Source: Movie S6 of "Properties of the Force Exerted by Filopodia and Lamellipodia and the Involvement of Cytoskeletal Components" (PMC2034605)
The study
The authors culture dorsal root ganglion neurons from P10-P12 rats on poly-L-lysine-coated glass for 24 to 48 h, and use optical tweezers to measure the force exerted by filopodia and lamellipodia of the growth cones.

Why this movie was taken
It is the example for a lamellipodium, with no drug treatment mentioned. A silica bead 1 µm in diameter, coated with amino groups to reduce sticking, is held by an infrared laser trap (stated stiffness 0.02 pN/nm) close to the growth cone. Displacement of the bead from its resting position in the trap reports lateral force. The image is a single transmitted-light view with no fluorescent marker. The cross probably marks the bead's equilibrium position in the trap, as in the paper's figures. The clock, upper right, is in seconds and runs from 0 to 53; the frames are about 0.5 s apart, although acquisition is given as 20 Hz. Scale bar 2 µm.

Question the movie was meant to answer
How do the lamellipodium and the trapped bead behave when they meet, and does the bead's position relative to the cross change, when and in which direction?

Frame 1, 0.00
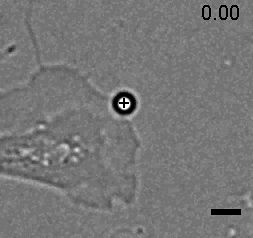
The growth cone of a sensory neuron is spread on the glass, with its neurite shaft entering from one side. Granular organelles, probably vesicles and mitochondria carried in along microtubules, fill its central domain and stop several micrometres short of the front. Beyond them lies the lamellipodium, a thin, organelle-free sheet, and a slender process, probably a filopodium, leaves its rear flank.

In growth cones generally, Arp2/3-branched actin polymerizes against the leading membrane while myosin II and membrane tension drive the network rearward. The edge advances when polymerization, coupled to the substrate through adhesions, outpaces that retrograde flow. The trapped bead acts as a spring-loaded obstacle to this balance: at 0.02 pN/nm, each 100 nm of lateral displacement means about 2 pN. Outward displacement would report pushing; inward displacement would mean the bead has stuck and is being pulled.

At this moment the leading edge runs up to the bead from both sides, so the two are touching or nearly so, although the bead's diffraction halo hides the interface and its height above the sheet is unknown. The bead is centred on the cross, so there is no appreciable net lateral force on it yet. A single frame cannot show whether the margin is advancing; its notched distal corner suggests uneven protrusion or local folding.

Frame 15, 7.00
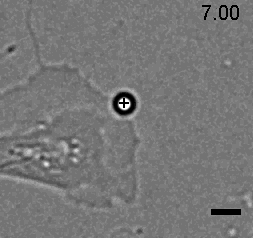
The lamellipodium is close to a standstill: over 7 s its leading edge beside the bead makes no clear net advance or retreat, so actin assembly at the membrane and retrograde flow are probably nearly balanced there, although without labelled actin neither rate can be seen. The margin still remodels locally. The notch at the distal corner becomes shallower, and the flank on the other side of the bead sharpens into a small angle, which suggests that protrusion and retraction are controlled over patches of about a micrometre.

The bead stays on the cross, so any steady lateral force is probably below about 1 pN. Contact without appreciable pushing fits a stalled edge, but the sheet could also be lying beneath the bead.

The central domain is livelier. A hooked organelle, possibly a mitochondrion, straightens and granules behind it rearrange, while the three foremost granules hold their place. This is probably short-range motor-driven movement, with microtubules and the actin network confining organelles behind the lamellipodium.

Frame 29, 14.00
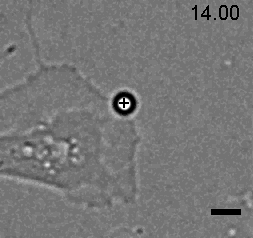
The lamellipodium still exerts no resolved force on the trap while its margin drifts slowly and organelle traffic continues behind it. After 14 s of apparent contact the bead is still on the cross; one frame at 11 s is about 40 nm off, but it returns at once, so neither sustained pushing nor pulling is resolved. The margin beyond the bead draws back by 0.15 µm or so, while the rear flank creeps out by about 0.1 µm. Assembly and retrograde flow are therefore nearly balanced, with a small local excess either way, though the sheet may still simply be passing beneath the bead.

A long, thin organelle, possibly a mitochondrion, reaches forward from the neurite until about 8 s and then draws back. Its front end withdraws by more than a micrometre, mostly between 8.5 and 10.5 s, at roughly 0.5 to 1 µm/s. That speed fits microtubule motors, probably dynein, although tilting out of focus could add to its disappearance. Nearby, a bar-shaped organelle becomes a compact spot, probably by turning or shortening. The three foremost granules barely move, suggesting tethering or confinement rather than general rearward flow of the central domain.

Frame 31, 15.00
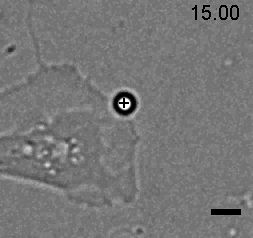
The growth cone's thin sheet seems to be remodelling in small patches, and its margin is still not advancing as a whole. Over this second the flank between the rear angle and the bead, nearly straight at 14 s, develops a small step, while the edge near the distal corner becomes crisper without a resolved displacement. A faint ridge between the central domain and the bead, present earlier, also stands out more by 15 s. It could be a fold, an actin-rich thickening or the start of a ruffle, as adhesion and actin assembly vary locally, although a slight focus change could sharpen it too.

The bead stays within about 20 nm of the cross, which is no more than the thermal scatter of this trap and the scatter over the first 14 s. The lamellipodium is therefore not yet pushing with a measurable force. The organelles hold their places.

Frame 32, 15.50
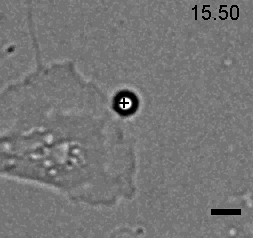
The growth cone has reorganized across what is almost certainly a cut in the recording, although the clock runs on by only 0.5 s. Organelles, ridge and margin all change together while debris on the glass stays put, and the two free edges differ by about as much as they do over 30 s or more elsewhere in the movie. What happened in between is unseen, and no rate can be taken from it.

On the far side of the cut the bead sits about 75 nm off the cross, away from the cell, equivalent to about 1.5 pN of push. Its dark ring is about a tenth wider, so it has probably also moved vertically, perhaps lifted by the sheet or a ruffle wedging beneath it. In related work, lamellipodia of these neurons often displaced beads both laterally and vertically [PMC3749134].

The distal margin now lies nearly 0.3 µm farther back and the small projection next to the bead is lost, while the rear flank lies 0.1 to 0.15 µm farther out and its angle is sharper. Forward pressure is therefore local. The ridge persists, though displaced. Dark spots, possibly small ruffles, are present near the bead and near the base of the slender process.

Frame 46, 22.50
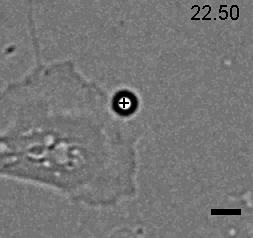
The growth cone does not build a growing lateral push. The bead settles from about 70 nm outward at 15.5 to 16.5 s to about 40 nm by 20 to 22.5 s, a fall from roughly 1.5 to 0.8 pN. The offset is small in any one frame, but it lasts for the whole interval and always points away from the cell, so a weak, sustained push is real unless the trap or the marker was reset across the cut. The bead's ring stays wide, so the vertical displacement also lasts; sustained support from a lamellipodium or ruffle beneath the bead would explain this, though the interface is hidden.

The margin largely keeps its outline, so assembly and retrograde flow are near balance. The dark spot on the sheet beside the bead fades gradually, perhaps as a local thickening or fold flattens, and the adjoining edge sharpens into a small outward angle.

Behind the front, elongated organelles, possibly mitochondria, bend into a loop and one granule creeps about 0.3 µm forward, while the foremost granules remain confined.

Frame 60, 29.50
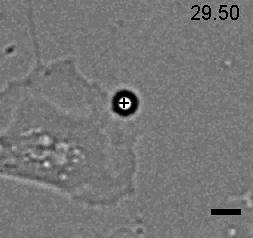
The lamellipodium gives the bead a brief extra push as a local thickening appears at the contact, then relaxes. The bead's outward offset rises to roughly 65 to 80 nm, about 1.5 pN, between 25 and 28 s and falls back to about 45 nm, or 0.9 pN, by 29.5 s. From 25 to 26 s a small dark bump stands out on the ring's cell-facing side, toward the rear flank; it is largest at 26 to 28 s, when the push is largest. It may be where a thickened edge or ruffle bears on the bead. The ring stays wide, consistent with continued vertical support.

Behind it, the ridge lengthens and bends into a curved band between the central domain and the bead, its middle moving about 0.25 µm rearward, or 0.04 µm/s. That is about half the retrograde flow measured in lamellipodia of these neurons, 0.08 µm/s [PMC4713067]. The band could be a membrane fold or an actin arc, which in other growth cones forms as myosin II compacts the rearward-flowing network. The distal corner draws back only about 0.1 µm.

In the central domain the organelle loop breaks up into less distinct shapes. One granule near the flank creeps forward another 0.4 to 0.5 µm, about 0.06 µm/s, much slower than sustained kinesin transport and so probably hindered. The foremost granules stay confined.

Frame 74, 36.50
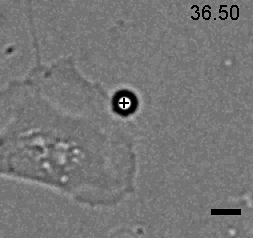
The lamellipodium keeps its stalemate with the trap. The bead stays roughly 40 to 50 nm outward of the cross, about 0.9 pN, with no resolved change in force. Its wide ring persists, and the small bump on its cell-facing rim weakens slowly. This fits a sustained contact partly beneath the bead, with little lateral push. The free margin keeps its general outline, while the small angle next to the bead becomes less distinct and the distal corner rounds slightly, as expected if protrusion is adjusted locally. The dark spot on the sheet beside the bead has nearly gone by 33 s.

The curved band behind the bead holds its position to within about 0.1 µm. Retrograde flow at the 0.08 µm/s measured in lamellipodia of these neurons [PMC4713067] would carry a passive fold about half a micrometre in 7 s, so this is probably a standing fold or an arc continually renewed in place.

In the central domain, a large granule creeps about 0.4 µm back toward the neurite, at roughly 0.06 µm/s, too slow for unhindered dynein transport. Beside it, a curved organelle curls into a C by 32 s, then opens and fades. The foremost granules remain confined.

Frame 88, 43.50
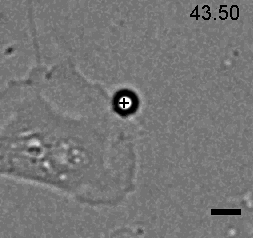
The lamellipodium's push on the trap is now building slowly. The bead moves from about 45 nm outward at 36.5 s to about 80 nm, or 1.6 pN, well beyond its earlier scatter when averaged over several frames. Its ring widens further over the same period, by about 3%, so the bead is probably displaced farther vertically as well. The first bump on its cell-facing rim weakens while a second appears from about 40 s, farther round toward the distal margin. Contact may therefore be shifting along the edge as a sheet or ruffle wedges against the bead's underside.

From about 39 s the edge between bead and distal margin grows out as a faint pointed flap, about half a micrometre long, while the distal corner rounds off and draws back; there is no general advance. A dark spot returns on the sheet where the earlier one had faded, perhaps because the same ruffle or thickening rises again. The curved band hardly moves, which supports a standing fold or a renewed actin arc.

In the central domain, a thin organelle, possibly a mitochondrion, stretches into an arc at about 41 s; by 43.5 s the arc is lost and the structures behind it form a ring. The foremost granules stay confined.

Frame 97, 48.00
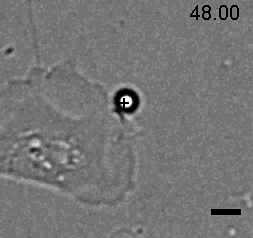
The growth cone now clearly pushes the bead outward. The offset climbs from about 80 nm at 43.5 s to just over 100 nm at 46 to 47 s, then in one second to roughly 190 nm at 48 s, or about 3.8 pN. Thermal motion in this trap should be only about 15 nm per axis, so it cannot explain this. The force is still modest beside the 20 pN that lamellipodia of these neurons can reach [PMC3749134].

The push seems to come from a small patch at the contact. The second rim bump grows until 47 s; by 47.5 to 48 s a dark, forked structure joins the bead to the sheet. It is probably a ruffle or thickened, actin-filled fold rising against the bead, although the bead's movement may also have uncovered it. A slow climb followed by a rapid step suggests lifting or slippage as well as steady polymerization. The ring is widest at 47 s and already narrowing by 48 s, so bead height is changing too.

The free margin makes no general advance; only the pointed flap beside the bead becomes clearer. In the central domain the arc-shaped organelle is visible again from 45 s, so it had probably only left focus. The foremost granules stay confined.

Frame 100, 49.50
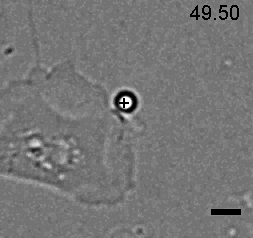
The lamellipodium loses its vertical hold on the bead abruptly but its lateral push more gradually. The bead's ring narrows sharply between 48 and 48.5 s, to slightly below its size at the start of the movie, and stays narrow. The bead has therefore probably changed height in one drop, perhaps back near its original level after sliding off a ruffle that had propped it up. The outward offset falls in smaller steps, from about 190 nm at 48 s to about 165 nm at 48.5 s and 130 nm, or 2.6 pN, at 49.5 s. This is still above the level before 47 s.

The forked structure now shows as a slanting dark bar with a bright border, clear of the ring along the bead's cell-facing side. It stays put as the bead moves, so it is probably part of the cell, such as an upturned, actin-rich edge, and may be bearing against the bead.

The free margin does not advance, and the foremost granules stay confined. The sudden height change fits slippage at the contact; the slower lateral decline fits yielding of an edge that still touches the bead.

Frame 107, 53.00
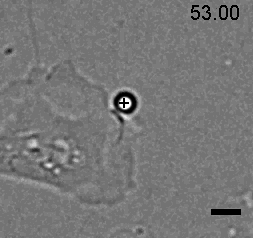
The lamellipodium loses most of its push but still holds the bead slightly outward as the recording ends. The offset eases from about 130 nm to 80 nm by 51 s and roughly 55 nm, or 1.1 pN, at 53 s. That is back to about the weak load seen before the push, and there is no second sudden step, so the contact yields gradually. The ring stays narrow, giving no sign that the bead is lifted again.

The upturned edge meanwhile becomes better defined: by 51 s a thin tail links the dark bar to the spot farther along the sheet, and by 53 s they form one curved line about 2 µm long. This is probably a continuous ruffle or fold, although tilting into focus could also join the pieces. Because the load falls as the fold becomes clearer, a more prominent fold does not mean a harder push.

The free margin makes no general advance. A flank granule moves about 0.4 µm back toward the neurite and organelle cluster, at 0.12 µm/s, probably by hindered motor transport, since the foremost granules stay confined.

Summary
The growth cone of a sensory neuron probes its surroundings with a thin, organelle-free lamellipodium. In growth cones generally, actin assembles against its edge while myosin II and membrane tension draw the network rearward, and adhesions turn the difference into protrusion. Here the lamellipodium lies against or near the trapped bead from the start, and for 15 s it exerts no measurable force. The recording is then almost certainly cut: at 15.5 s margin, organelles and bead have all changed at once. After the cut the bead sits slightly outward and its ring is wider, as if the sheet had lifted it. A weak load of about 0.7 to 1.5 pN persists to about 40 s, rises to 2 pN by 47 s and reaches about 3.8 pN at 48 s as a dark fold emerges at the contact. The ring then narrows abruptly, while the load eases to 2.6 pN by 49.5 s and 1.1 pN by 53 s. The rear flank ends 0.3 to 0.4 µm farther out and the distal edge about 0.3 µm farther back, with most of the distal change falling in the cut. Organelles rearrange throughout, but the foremost granules stay confined behind the lamellipodium.

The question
The movie answers this partly. The lamellipodium pushes the bead away from the cell, and no inward pull is resolved. The bead stays centred on the cross, within about 20 nm apart from brief excursions, through 15 s. Its outward offset is about 75 nm at 15.5 s, 40 nm at 22.5 s, 45 nm at 29.5 and 36.5 s and 80 nm at 43.5 s. The clear push peaks at 48 s, at about 190 nm, relaxing to 130 nm at 49.5 s and 55 nm at 53 s. The wide ring from 15.5 to 48 s, widest at 47 s, suggests vertical displacement too, as lamellipodia of these neurons often produce [PMC3749134], but its size and direction are uncalibrated. First contact is not seen, the start of the weak push falls in the cut, the interface is hidden, and forces come from the stated stiffness.

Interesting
The bead's ring widens slowly from about 37 to 47 s, then collapses within about a second as the lateral push peaks. The fold beside the bead emerges with that peak but sharpens while the load falls. It could be a ruffle that lifts the bead and then lets it slip; confidence is moderate. Lamellipodia of these neurons lift and ruffle as they retract [PMC4713067]. Labelled F-actin and membrane, imaged with three-dimensional bead tracking, would test this.

A second dark fold lies on the rear flank, near the base of the slender process; it is a spot from 15.5 s and lengthens into a bar by about 40 s. Ruffling may therefore be a general response to weak adhesion or fast assembly rather than to the bead; confidence is low to moderate. Comparing cones with and without beads, and on laminin, would help.

The ridge behind the bead bends into a curved band and moves about 0.25 µm rearward between 22.5 and 29.5 s, then drifts less than 0.2 µm in the remaining 23 s. It could be a continually renewed actin arc or a standing membrane fold; confidence is low. Actin speckle imaging, with and without blebbistatin, would separate these, because an arc should show actin passing through it and weaken when myosin II is inhibited.

